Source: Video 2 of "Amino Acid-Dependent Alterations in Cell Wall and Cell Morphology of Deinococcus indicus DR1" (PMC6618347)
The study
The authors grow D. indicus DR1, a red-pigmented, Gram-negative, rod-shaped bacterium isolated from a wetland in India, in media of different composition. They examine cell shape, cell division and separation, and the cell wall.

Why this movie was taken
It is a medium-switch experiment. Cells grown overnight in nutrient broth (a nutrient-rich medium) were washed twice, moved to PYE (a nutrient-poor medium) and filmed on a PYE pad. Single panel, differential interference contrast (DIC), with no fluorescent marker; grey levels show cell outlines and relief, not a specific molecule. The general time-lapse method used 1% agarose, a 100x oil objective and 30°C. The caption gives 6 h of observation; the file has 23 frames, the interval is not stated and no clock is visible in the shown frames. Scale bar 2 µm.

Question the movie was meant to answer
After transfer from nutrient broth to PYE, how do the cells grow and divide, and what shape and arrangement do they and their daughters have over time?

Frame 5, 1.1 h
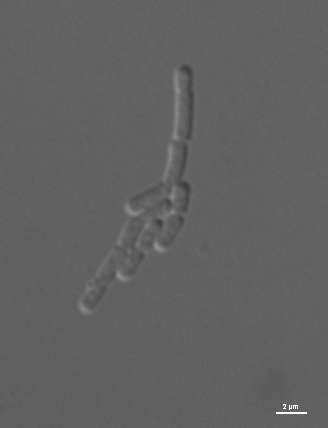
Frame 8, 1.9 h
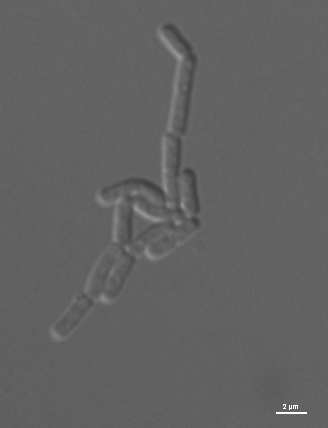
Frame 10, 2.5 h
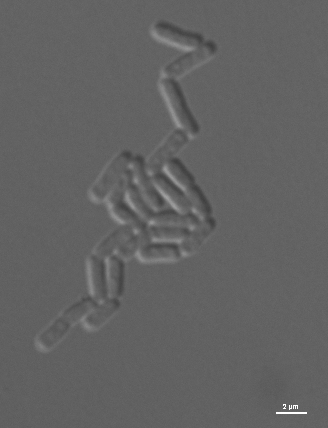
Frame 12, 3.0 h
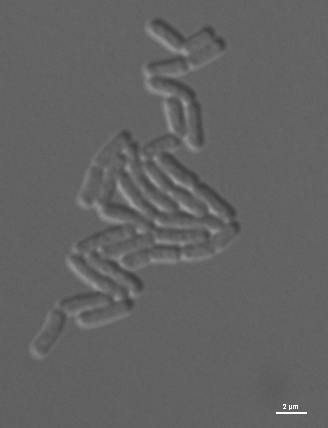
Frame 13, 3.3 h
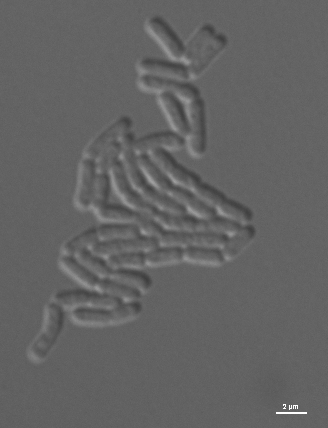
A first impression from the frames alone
One division junction appears to act as a pivot for about 3 h, through later rounds of division. Frames: a cross-junction is present in this rod by 0.8 h, bends by 1.4 h, and then stays at the colony apex to about 3.3-3.8 h while the rods on both sides elongate, divide and splay. Elsewhere, other junctions lost pole contact sooner (the inherited junction by 1.1 h, the inner rod of the free arm by 3.0 h). Inference: if the same two poles stay paired throughout, release is not simply set by junction age, which weakens the summary's idea that new septa hinge and old ones slip. Incomplete envelope splitting, or a pole pair that is unusually adhesive, could vary from junction to junction. Background: cell separation is studied in this strain, but variation between individual junctions is not mentioned.

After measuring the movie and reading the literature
Some sister bacteria stay paired for hours
In one growing bacterial colony, 2 of 5 followed pairs of sister cells kept their joined ends together for about 2.7 hours or more, so the pair first noticed is not exceptional, and it does not show that the age of a junction is irrelevant.

First, what is missing: DIC cannot show whether two touching poles are linked, load was not measured, and ages of junctions present at frame 1 are unknown. Cause is therefore untested throughout.

When a rod-shaped bacterium divides, its two new poles may part, slide past each other, or stay joined at one edge like a hinge. The first reader proposed that one junction in this Deinococcus indicus colony stayed paired for about three hours, so that release is not simply set by junction age.

The pairing is real. A septum is visible in the right flanking rod at 0.8 h; the pair bends and the lower daughter's new pole becomes the colony's apex. The pole caps stay 0.76-1.11 um apart, about one cell width, from 1.9 to 3.5 h while the daughters grow and divide. The gap then opens to 1.33, 1.86 and 2.66 um in successive frames as an inner rod's pole wedges in. Pairing lasts about 2.7 h. The apex is carried outward about 7 um, with the field itself stable, so it is not a fixed pivot.

It is not exceptional. Of five junctions followed, two, the apex and the first septum of the top rod, stay paired for about 2.7 h or more. A third holds for at least about 1.6 h before it is lost in the crowd. The top rod's open V has no close neighbours early on, which suggests a true link, by inference. In the nutrient-broth movie one of two junctions slides apart and the other stays hinged to the end; the authors arrow such retained sites.

The argument against age fails, and the small count leans the other way. Both sliding releases in this movie were inherited junctions: one by 0.8 h, the other at 2.5-2.7 h. None of the three junctions born during the film slid free; the apex pair was wedged apart. Age, local load, or both could explain this. Five junctions in one colony cannot decide.

The source paper follows no junction in PYE; Figure 5 gives only snapshots at 5 and 18 h. Its sentence that there was 'no lag in daughter cell separation' is mildly qualified by two pairs in contact for longer than the 120 min generation time. Retained hinges in this strain are already shown in nutrient broth, and hinging, sliding and buckling of sisters are described in other bacteria.

Verdict: observation confirmed; special status of this junction and the case against age not supported.

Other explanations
1) Release follows junction age, new septa hinging and old ones slipping: not excluded, and the small count leans towards it (about 45% as a contributor). 2 of 2 inherited junctions (J0, I) slid; 0 of 3 film-born ones (apex, T, L) did. The sliding junction in Video_1 was also present at frame 1. Ages before frame 1 are unknown, so the test needed, contact survival against true age, cannot be run.
2) Pure steric apposition with no link once cells lie side by side: possible for the late part, after about f9-f12 (about 40%). Against for T at f8-f11, an open V with no neighbours.
3) Special adhesion or incomplete envelope splitting at the apex junction alone (about 7%): no evidence, and T equals it.
4) Tracking error or partner exchange before f14 (about 7%): the dark apex cap is continuous in f4-f16; another rod's pole intervenes only at f15-f16.
5) Residual nutrient-broth chaining after the switch (about 30% as a contributor): untestable without a PYE-to-PYE movie.

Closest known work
Nearest: PMC6618347 (source, opened): same strain, hinged division sites kept for hours in nutrient broth (Fig. 2). Left as new: only that 2 of 5 junctions in one colony moved to PYE also keep pole contact for about 2.7 h or more.
PMC4999543 (opened, passages): hinged sisters after rapid separation in Actinobacteria and staphylococci; same one-sided hinge, other phyla, millisecond fracture.
PMC2818839 (opened, passages): E. coli daughters slide side by side in about 95% of divisions on agar; tip-to-tip interaction can hold strings; no tracking of long-lived hinges in the passages read.
PMC5856753 (opened, passages): old-pole adhesion makes E. coli and P. aeruginosa sisters push together, buckle and rearrange; a mechanical route to folding; pole-contact lifetime not the subject in the passages read.
Searches gave nothing closer; titles and openings only.

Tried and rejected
A check's distances were rejected because at f16 they used the inner rod's pole; corrected in a check after a check. T's birth at f4-f5, read by eye, was withdrawn: the notch is measurable and persistent only from f6, cutting T from about 3 h to at least 2.7 h. The same notch profile failed to date the apex junction, whose birth rests on visual reading. The drift test in a check was invalid and was replaced by a check. The distance measure does detect release (apex f15-f17, junction I, the Video_1 sliding pair). No survival curve: five junctions, unknown ages for two, T and L censored.

